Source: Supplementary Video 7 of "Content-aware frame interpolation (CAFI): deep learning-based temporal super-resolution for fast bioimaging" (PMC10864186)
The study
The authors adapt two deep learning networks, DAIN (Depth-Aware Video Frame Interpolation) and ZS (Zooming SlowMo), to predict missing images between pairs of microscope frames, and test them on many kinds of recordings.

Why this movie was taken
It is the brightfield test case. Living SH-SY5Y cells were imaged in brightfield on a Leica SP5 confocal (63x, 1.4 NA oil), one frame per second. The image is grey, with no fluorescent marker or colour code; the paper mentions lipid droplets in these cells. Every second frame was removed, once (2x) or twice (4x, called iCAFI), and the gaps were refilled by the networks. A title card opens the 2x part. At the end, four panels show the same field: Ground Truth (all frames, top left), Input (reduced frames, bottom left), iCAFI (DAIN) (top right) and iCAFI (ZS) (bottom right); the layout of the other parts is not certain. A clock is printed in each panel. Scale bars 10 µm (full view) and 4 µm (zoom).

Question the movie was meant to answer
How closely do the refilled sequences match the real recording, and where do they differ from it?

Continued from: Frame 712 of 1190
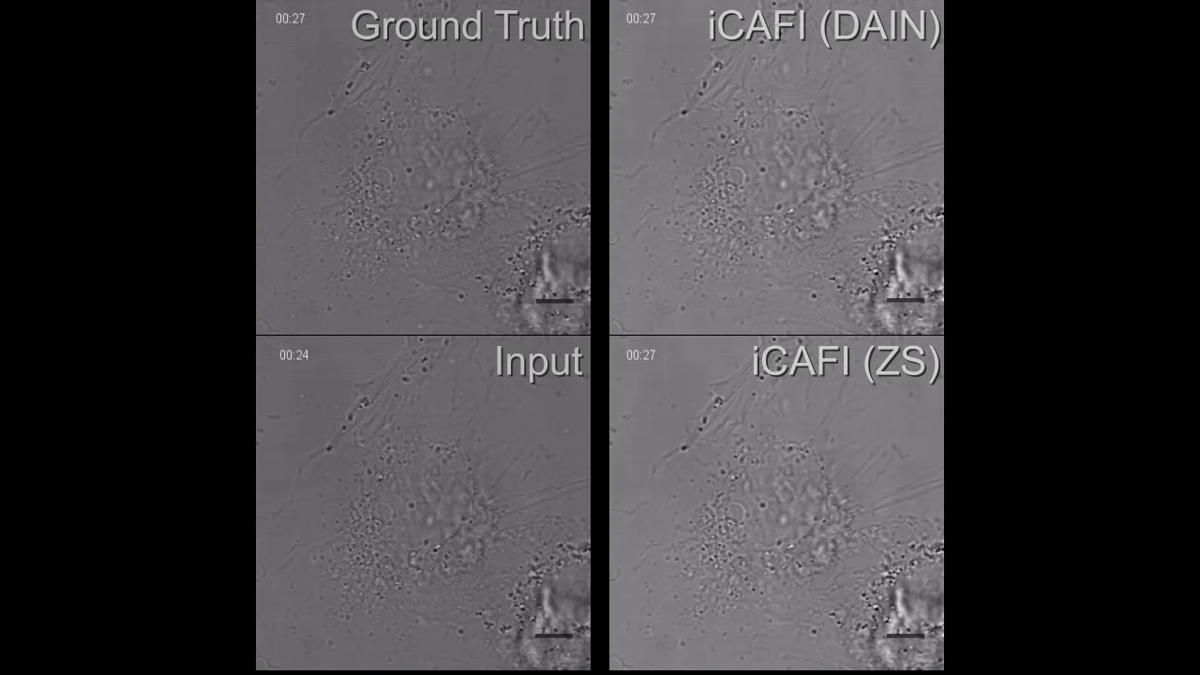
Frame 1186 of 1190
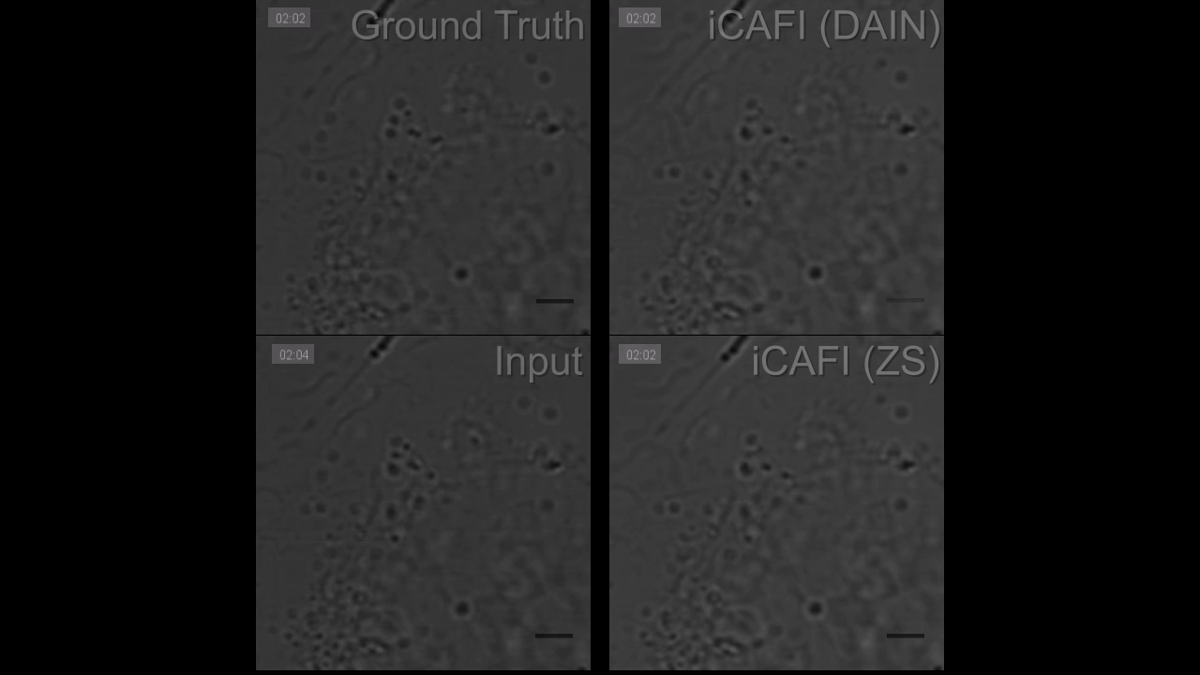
The slender process has nearly completed its withdrawal across this close-up field. Its leading cargo moves roughly 14 µm toward the base between 27 and 122 s, measured against the dish rather than the drifting central cell. That averages about 0.15 µm/s, near 0.1 at first and 0.2 to 0.3 toward the end, consistent with the earlier showing and with sustained contraction as adhesions give way. The string of cargo is still compact at its end, so the process probably retracts with its granules.

At 122 s, between Input images, both networks place the process close to where the recording has it, as expected for steady movement. They fail more on the central cell's small granules. Two neighbours that the recording resolves become one broad body, and a dark granule farther down appears already, though it is clear only in Input at 124 s. These organelles probably turn, tilt or change depth within the gap, leaving no path to infer. The dimming is the final fade-out.

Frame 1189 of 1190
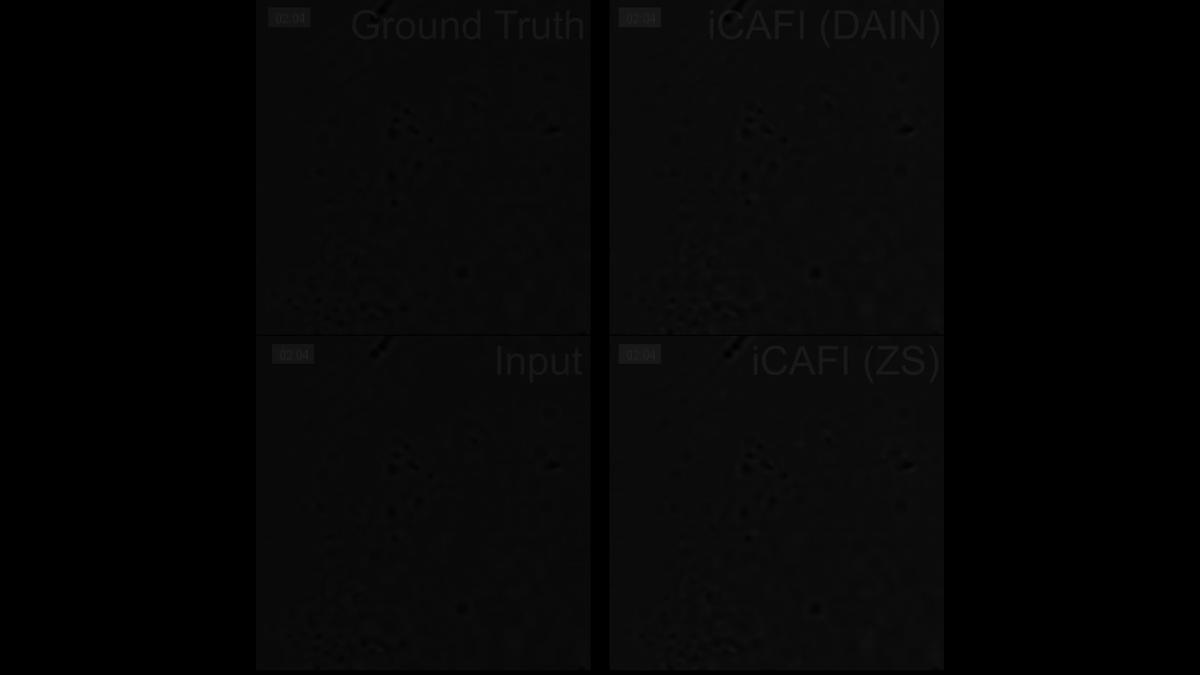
The central cell's small granules keep regrouping within seconds. In the recording, the group near the process resolves into separate round bodies between 122 and 124 s, one member moves about 0.7 µm, and a dark granule becomes clear farther down. The larger isolated granule does not move measurably, so neither stage drift nor wholesale cytoplasmic flow explains this. Jiggling, short motor steps or small changes in depth or tilt probably do. The fade follows the same cells and should not be read as granule loss.

The process's leading cargo shifts no more than about half a micrometre, consistent with slow withdrawal but too little to prove it.

The new dark granule supports the previous reading: both networks showed it at 122 s because they drew on the image from 124 s. Their good match now adds little, as this is probably a retained frame. Overall, gradual withdrawal is refilled well, while brief, untraceable organelle rearrangements are blurred or mistimed.

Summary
SH-SY5Y cells combine slow changes of shape with faster organelle transport, and the slender process shows both. Over the recording (20 to 124 s), its cargo-bearing end withdraws about 15 µm: 5.5 to 6 µm by 80 s at a nearly steady 0.1 µm/s, then about 8.5 µm by 120 s, reaching nearly 0.3 µm/s. Actomyosin contraction as adhesions give way is the probable cause, though dynein drawing cargo back could contribute. Meanwhile, cargo moves outward in bursts. A middle granule steps about 1 µm (22 to 24 s) and is then carried back; a pair runs to the end between 46 and 52 s, and another granule covers 2.4 µm between 54 and 56 s. They form a tight row (80 s), which opens into separate beads by 120 s. Threads appear beside the leading granule from about 26 s. One bends and knots (80 to 84 s), then falls into line with a strand left on the vacated path, which stays visible until about 118 s.

In the central cell, crowded granules, possibly lipid droplets, regroup within seconds. The ring-shaped body and its dark neighbour drift nearly 3 µm with nearby organelles by 80 s while objects on the dish stay put, then barely move. Later sequences replay these events; early in the fourfold close-up the clock reads several seconds behind, because the image stamped 23 s there matches the one stamped 30 s in the twofold close-up.

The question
The movie answers partly. Both networks match the recording well where movement is slow and steady: the process end is placed correctly at 122 s in the twofold (frame 355) and fourfold (frame 1186) tests. They differ where organelles take paths that cannot be inferred. The outward-moving granule is misplaced at 22 s (frame 376); at 54 s DAIN draws a granule about to run as two faint copies and ZS nearly loses it; a fading bright granule leaves traces at 27 s (frame 712); and at 122 s neighbours merge and a dark granule appears early (frame 1186). Frames 256, 517 and 1189 fall on retained images, so agreement there proves little. By the clocks, both tests bridge four-second gaps, so they do not compare gap lengths. The movie prints no error measure. Correlating the panels between retained images gives about 0.76 to 0.81 with the recording for both networks, against about 0.68 to 0.74 for simply holding the Input image. DAIN scores slightly higher in the full view, but also on retained frames, and the two are level in close-up, so neither clearly wins.

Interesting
First, granules travel outward while the process withdraws, one of them faster than 1 µm/s. Transport tracks may therefore stay usable during retraction, with motors working against the net movement. I am fairly confident of the opposite movements, but not of the motor. Pauses and reversals need no special regulator, since purified dynein and kinesin on one vesicle produce them (PMC10662051). EB3 comets would show microtubule polarity, and acute kinesin or dynein inhibition should identify the motor.

Second, withdrawal quickens late, and the strand left behind becomes wavy and ends near small round bodies (120 to 124 s). This could be adhesion release followed by beading of a slack retraction fibre. I am fairly sure of the speed change, less of the beading. Labelled paxillin and membrane, with blebbistatin to block myosin II, would test both.

Third, small central granules switch between bright-centred and dark forms or regroup within seconds, while the isolated dark granule keeps its form. Bright centres are about as common throughout, so fading is not the cause. The granules may be shifting in depth or tilting, and some may not be droplets. Confidence is low, since focus can mimic this. Fast z-stacks with BODIPY and LysoTracker would separate the possibilities.

